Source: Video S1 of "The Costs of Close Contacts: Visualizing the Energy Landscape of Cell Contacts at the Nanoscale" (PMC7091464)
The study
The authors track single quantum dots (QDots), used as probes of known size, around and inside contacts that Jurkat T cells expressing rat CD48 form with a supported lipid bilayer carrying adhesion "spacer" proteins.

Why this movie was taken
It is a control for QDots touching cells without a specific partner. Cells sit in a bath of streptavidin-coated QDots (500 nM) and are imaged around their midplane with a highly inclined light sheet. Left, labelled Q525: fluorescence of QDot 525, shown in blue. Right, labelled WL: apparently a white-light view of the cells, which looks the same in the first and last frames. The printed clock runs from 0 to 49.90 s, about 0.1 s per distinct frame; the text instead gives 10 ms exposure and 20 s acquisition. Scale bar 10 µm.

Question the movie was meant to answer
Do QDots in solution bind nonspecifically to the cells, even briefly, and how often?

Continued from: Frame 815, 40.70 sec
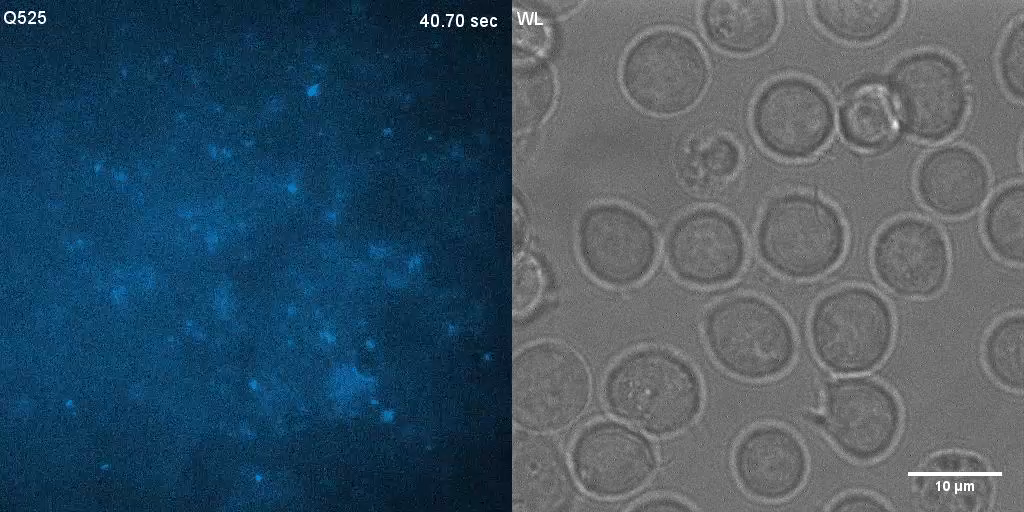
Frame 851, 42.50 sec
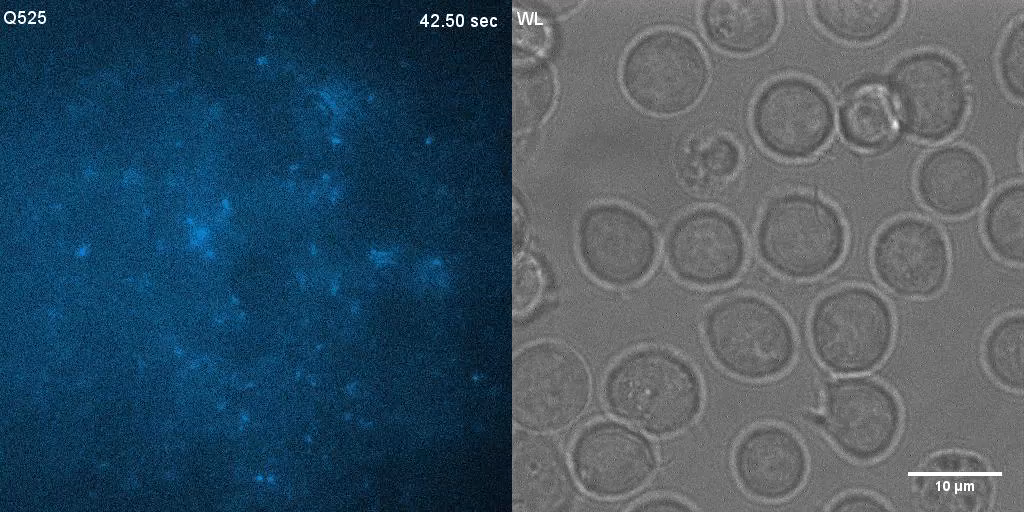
One held QDot spot is lost in a single step. The spot with no resolved cell beside it, motionless and bright for over 7 s, is present at 41.3 s and absent at 41.4 s, and it does not return by 42.50 s. This fits release of one object or one lasting dark state; gradual drift out of focus would have faded it.

The other sites hold. The textured patch in the gap between the paired cells stays within about a micrometre, though its outline and brightness change; it is probably several QDots or a defocused cluster pinned near a membrane outside the light sheet. The flank-spot cell's spot, the rim spot on the outlying cell and the spot at the margin of the flank-spot cell's neighbour all remain in place.

The broad aggregate beyond the smaller paired cell becomes compact, moves about 1.5 µm in 0.3 s and is gone by 41.60 s, so it was not held. The patch beside the chain is newly arrived, lies in medium and is untested. No cell gains a rim.

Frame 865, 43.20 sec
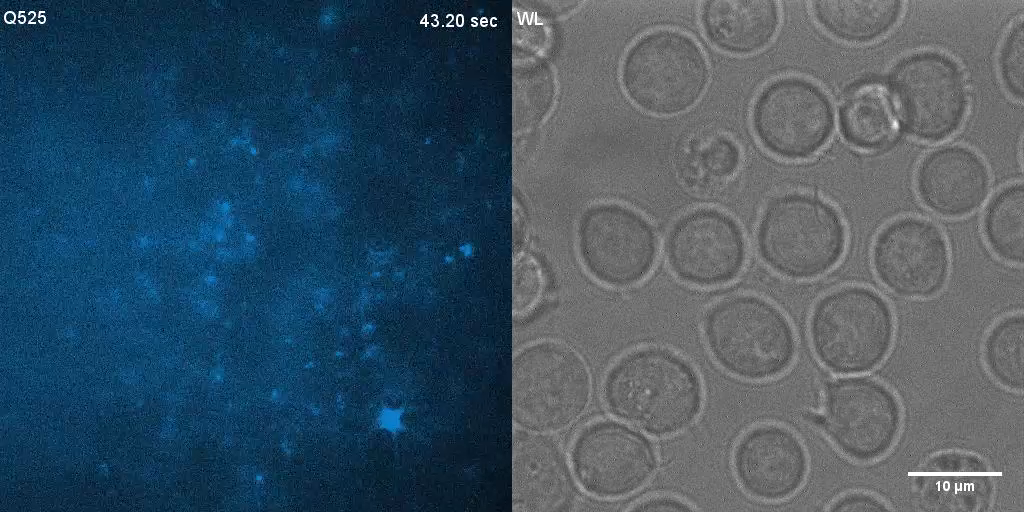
The captured QDots stay where they are. The textured patch in the gap between the paired T cells remains within about a micrometre for another 0.7 s, its outline changing from compact to open and curved, as several QDots shifting on a membrane or moving slightly in depth would look. The flank-spot cell's spot and the rim spot on the outlying cell also persist; the spot at the margin of the flank-spot cell's neighbour drops out for a few tenths of a second and returns by 42.9 s in the same place, as blinking would look.

The patch beside the chain does not stay put. It gives way to haze at 42.60 s, then to roaming spots, favouring passage.

A very bright QDot aggregate appears at 43.20 s, absent at 43.10 s. It lies about 6 µm from the nearest resolved cell, the smaller paired cell, so it is in open medium and its brightness says nothing about binding. A string of spots along the margin of the smaller paired cell is equally new and untested.

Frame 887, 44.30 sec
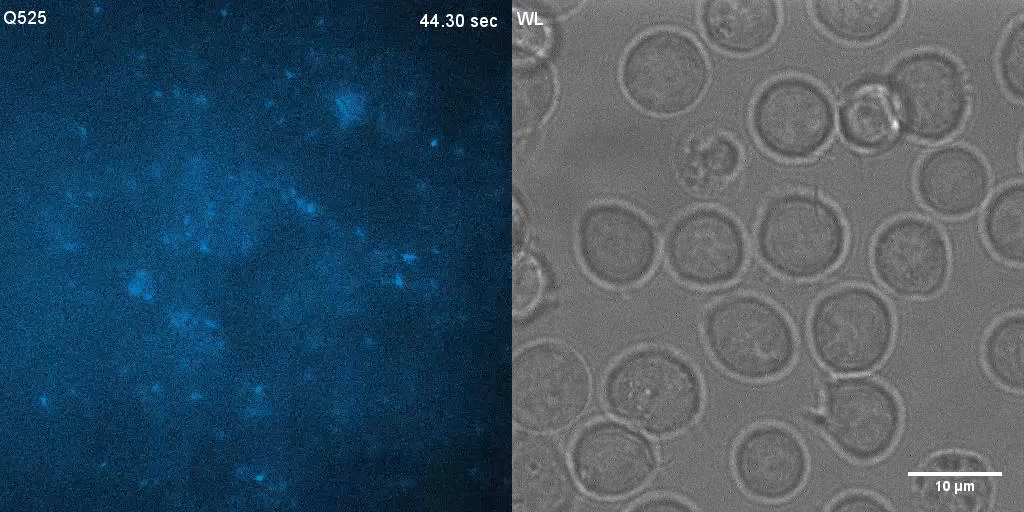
The T cells release nothing new in this second. The textured patch in the gap between the paired cells grows faint and diffuse around 44.1–44.3 s but keeps recurring within about a micrometre, so the fading looks like QDots moving slightly in depth and not release. The rim spot on the outlying cell, held for nearly seven seconds, brightens while staying within about 0.3 µm; more QDots gathering or a better focus would both do this. The flank-spot cell's spot and the one at its neighbour's margin also persist.

The very bright aggregate in the medium is gone by 43.30 s, so it merely crossed the light sheet, and the string of spots along the smaller paired cell's margin has dispersed by then.

Another aggregate, if one object, drifts from beside a small single cell into the medium toward the outlying cell in steps of about 1–2 µm, consistent with diffusion. Signal in the lit medium between the chain and the larger paired cell recurs but roams, and it lies clear of both margins, so it is not evidence of contact.

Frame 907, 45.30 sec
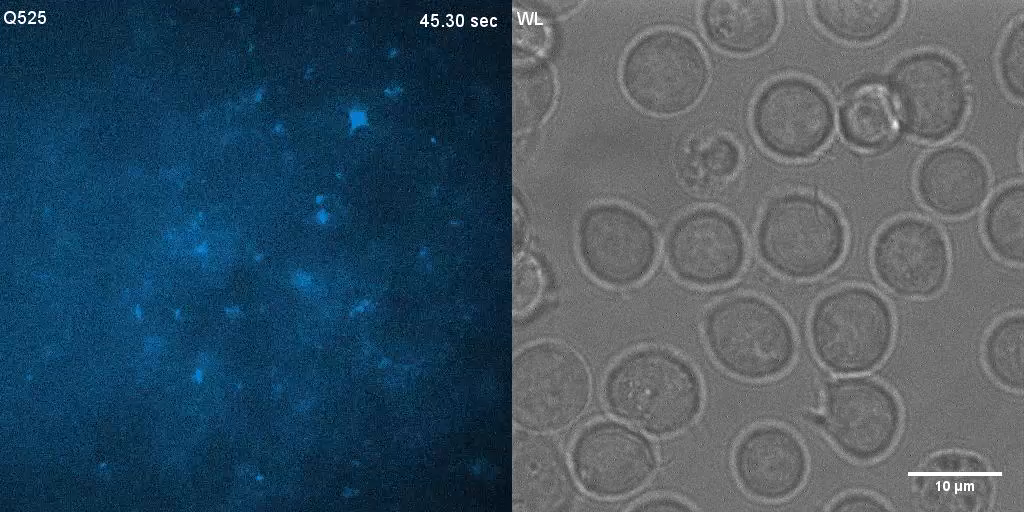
The held QDots remain in place while the bath keeps moving. The textured patch in the gap between the paired T cells recurs within about a micrometre in most views and is faint by 45.30 s, as weakly held QDots moving in depth would be. The rim spot on the outlying cell stays within about 0.3 µm for another second, which favours binding to its margin. The flank-spot cell's spot is in place in every view, and the spot at its neighbour's margin in most; brief signal beside the former around 44.60–44.80 s does not last.

The aggregate in the medium between the small single cell and the outlying cell now roams within about 2–3 µm, shifting by up to 1.5 µm between views, if it is one object. No resolved cell touches it there, so slow diffusion of a large particle, or motion hidden in depth, is a likelier reason than tethering to a membrane or trapping in a crevice. No rim forms.

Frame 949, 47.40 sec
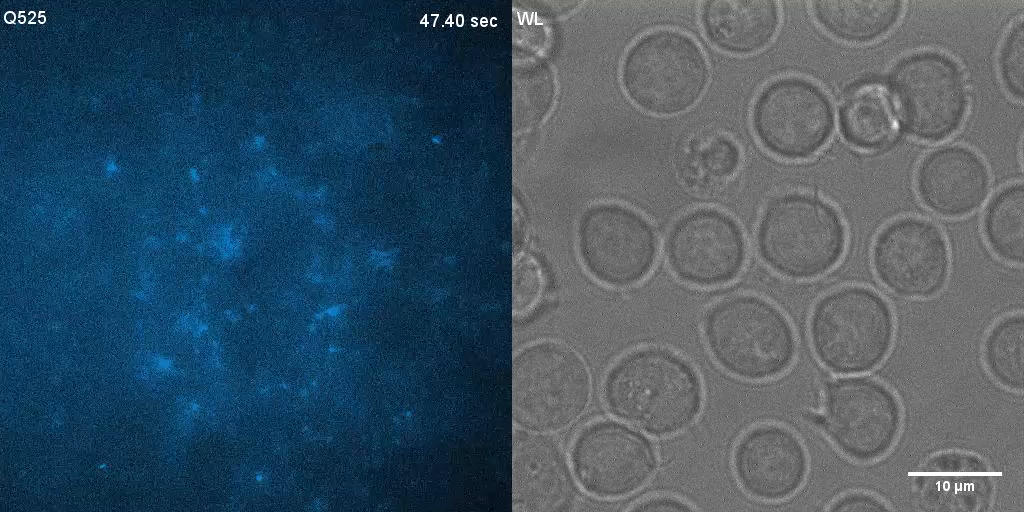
Four sites keep their QDots through these two seconds. The flank-spot cell's spot and the one at its neighbour's margin are in place in nearly every view. The rim spot on the outlying cell, still bright at 47.40 s, stays within a few tenths of a micrometre in most views. The textured patch in the gap between the paired T cells, faint at 45.30 s, recurs within about a micrometre, so the fading was not release.

Further along the same gap, a bright cluster stays within about 1 µm from 46.20 to 46.40 s and has moved about 2 µm by 46.60 s. Such a stay is no longer than free clusters of this brightness often show, so it is not evidence of capture.

The aggregate in the medium beyond the small single cell roams over about 4 µm until 46.50 s and is then lost, as a large free particle drifting out of the sheet would be. Beside the chain, another aggregate, if one object, sharpens from a faint disc at 46.40 s to a bright patch about 46.7–46.8 s and then drifts in 1.5–2 µm steps, as a free cluster moving in depth would. No rim forms.

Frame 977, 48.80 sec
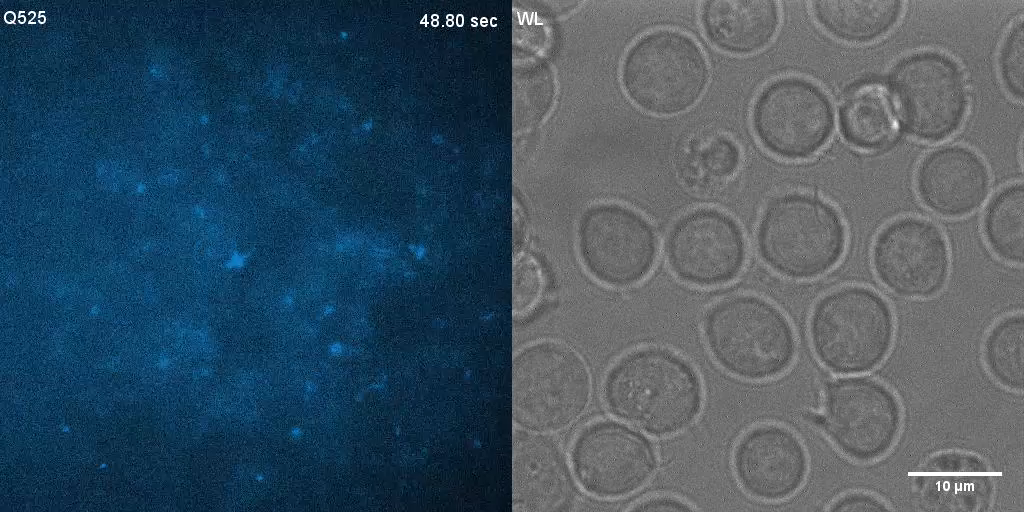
T cells hold QDots at the same few sites while the rest of the bath keeps moving. The flank-spot cell's spot is in place in every view, the spot at its neighbour's margin in nearly every one, and the textured patch in the gap between the paired cells recurs within about a micrometre although diffuse. Its persistence as its outline changes fits QDots held loosely near a membrane.

The rim spot on the outlying cell is dark from 47.6 to 47.9 s and returns in place from 48.0 s. A dark gap of a few tenths of a second with no change of position is what blinking or slight axial movement of bound QDots would give; released QDots would not come back to the same point.

A cluster meets the chain of smaller cells. Signal lies just outside the first and second cells at 48.40 and 48.60 s and overlaps the margin of the second at 48.80 s, about 3 µm further on, if it is one object. This is either contact in the notch where the two cells meet or passage above the membrane; its dwell is not yet known. No rim forms.

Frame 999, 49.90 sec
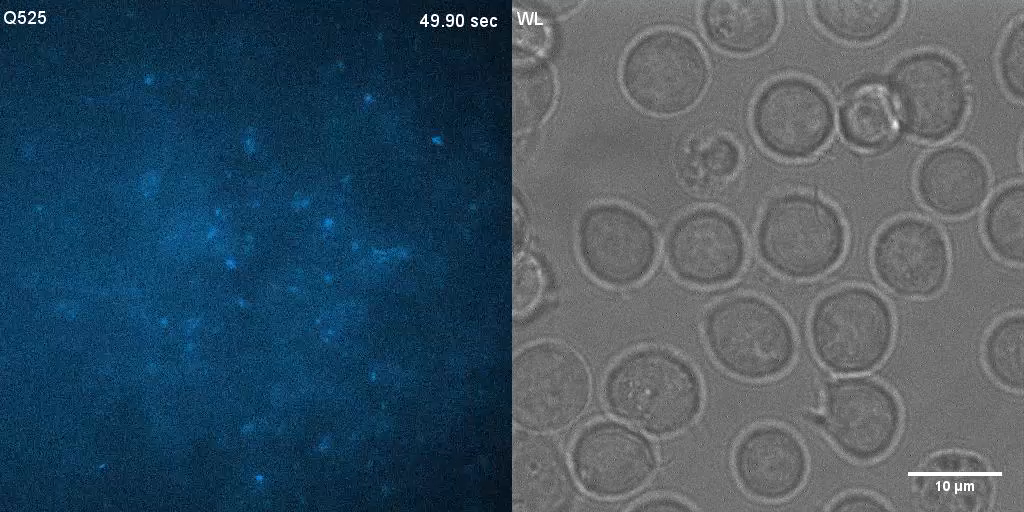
Nonspecific capture of QDots stays sparse as the recording ends. The flank-spot cell's spot is still in place, 39 s after it arrived. The rim spot on the outlying cell, the spot at the margin of the flank-spot cell's neighbour and the textured patch in the gap between the paired cells also recur in place. Abrupt arrivals and dark gaps at these sites fit bound QDots better than autofluorescent granules, which should neither arrive nor blink.

A cluster is delayed where the first and second cells of the chain meet. If it is one object, it leaves the second cell's margin by about 2 µm at 49.00 s, is drawn out along the notch at 49.20 s, becomes a diffuse patch around 49.5–49.7 s and is a compact spot at the margin at 49.90 s. It keeps within about 2–3 µm for a second while changing shape, so hindered movement in depth within the notch fits better than firm attachment.

No cell has gained a rim, so most of the visible surface shows no lasting capture; contacts shorter than a frame remain untested.

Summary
Streptavidin-coated QDots with no designed partner diffuse around T cells, so a compact signal that stays put suggests capture. Where the cells lie is shown by about a dozen rounded areas, 4–8 µm wide, that exclude QDots throughout; the white-light outlines do not match them and are probably from another time or field. Most distinct spots are probably small clusters, and nearly all turn over within tenths of a second. A large aggregate drifted between two cells from 24.70 s and went in and out of focus in open medium until 28.80 s; a very bright one at 43.20 s crossed open medium within one frame.

A few sites differ. One cell's flank held a spot from about 3.4 s to 33 s, with gaps, and another that arrived in a single frame at 10.5 s and stayed to the end. The rim of an outlying cell held signal from 22.6 s, with gaps, and a third cell's margin from about 37.8 s. A crevice between two touching cells held a spot from 5.1 to 9.2 s, and a blurred patch stayed in the gap between two large cells from 36.7 s. A spot with no resolved cell beside it came at 23.2 s and vanished abruptly after 41.3 s. No cell gains a rim of QDots.

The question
The movie answers this largely. QDots do bind nonspecifically, but rarely: roughly seven sites held signal for seconds, four of them at the margins or flank of three cells out of about a dozen. Outside these sites, none of about 15,000 short tracks of bright spots lasted 0.8 s; the longest was 0.7 s, and about 95% were seen in one frame. Tracks of tenths of a second were only slightly commoner than in shuffled frames, as slow clusters would give, so brief binding is not demonstrated. Dim single QDots and contacts shorter than a frame (0.1 s by the printed clock) would be missed. If the acquisition really lasted 20 s, all dwell times are 2.5-fold shorter.

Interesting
1. Held spots start and stop abruptly: one arrived within a frame at 10.5 s, one left between 26.1 and 26.2 s and came back in place at 28.9 s, one left after 41.3 s. This favours a few bound, perhaps blinking QDots over autofluorescent granules. I am fairly certain of the retention, less of what holds it. Free biotin, or NeutrAvidin-coated QDots, would test streptavidin-specific binding; z-stacks with a membrane dye would place the spots.

2. Clusters linger at cell margins without being kept: at the larger paired cell from 14.6 to 16.7 s and 33.1 to 34.9 s, and in a notch between two touching cells from 48.80 s. Membranes may hinder diffusion without adhesion, which matters when slow motion is read as contact. I am only moderately sure, because object identity is uncertain and similar pauses occur in open medium, as around 37.1–37.9 s. Fast 3D tracking of inert beads of several sizes, beside cells and in open medium, would test it.

3. QDots appear clustered, since steps of about 1 µm per 0.1 s suggest objects of 0.1–0.2 µm. The probe size would then not be uniform. I am fairly confident that aggregates exist, less so of their size. Dynamic light scattering, and imaging before and after filtration, would check.

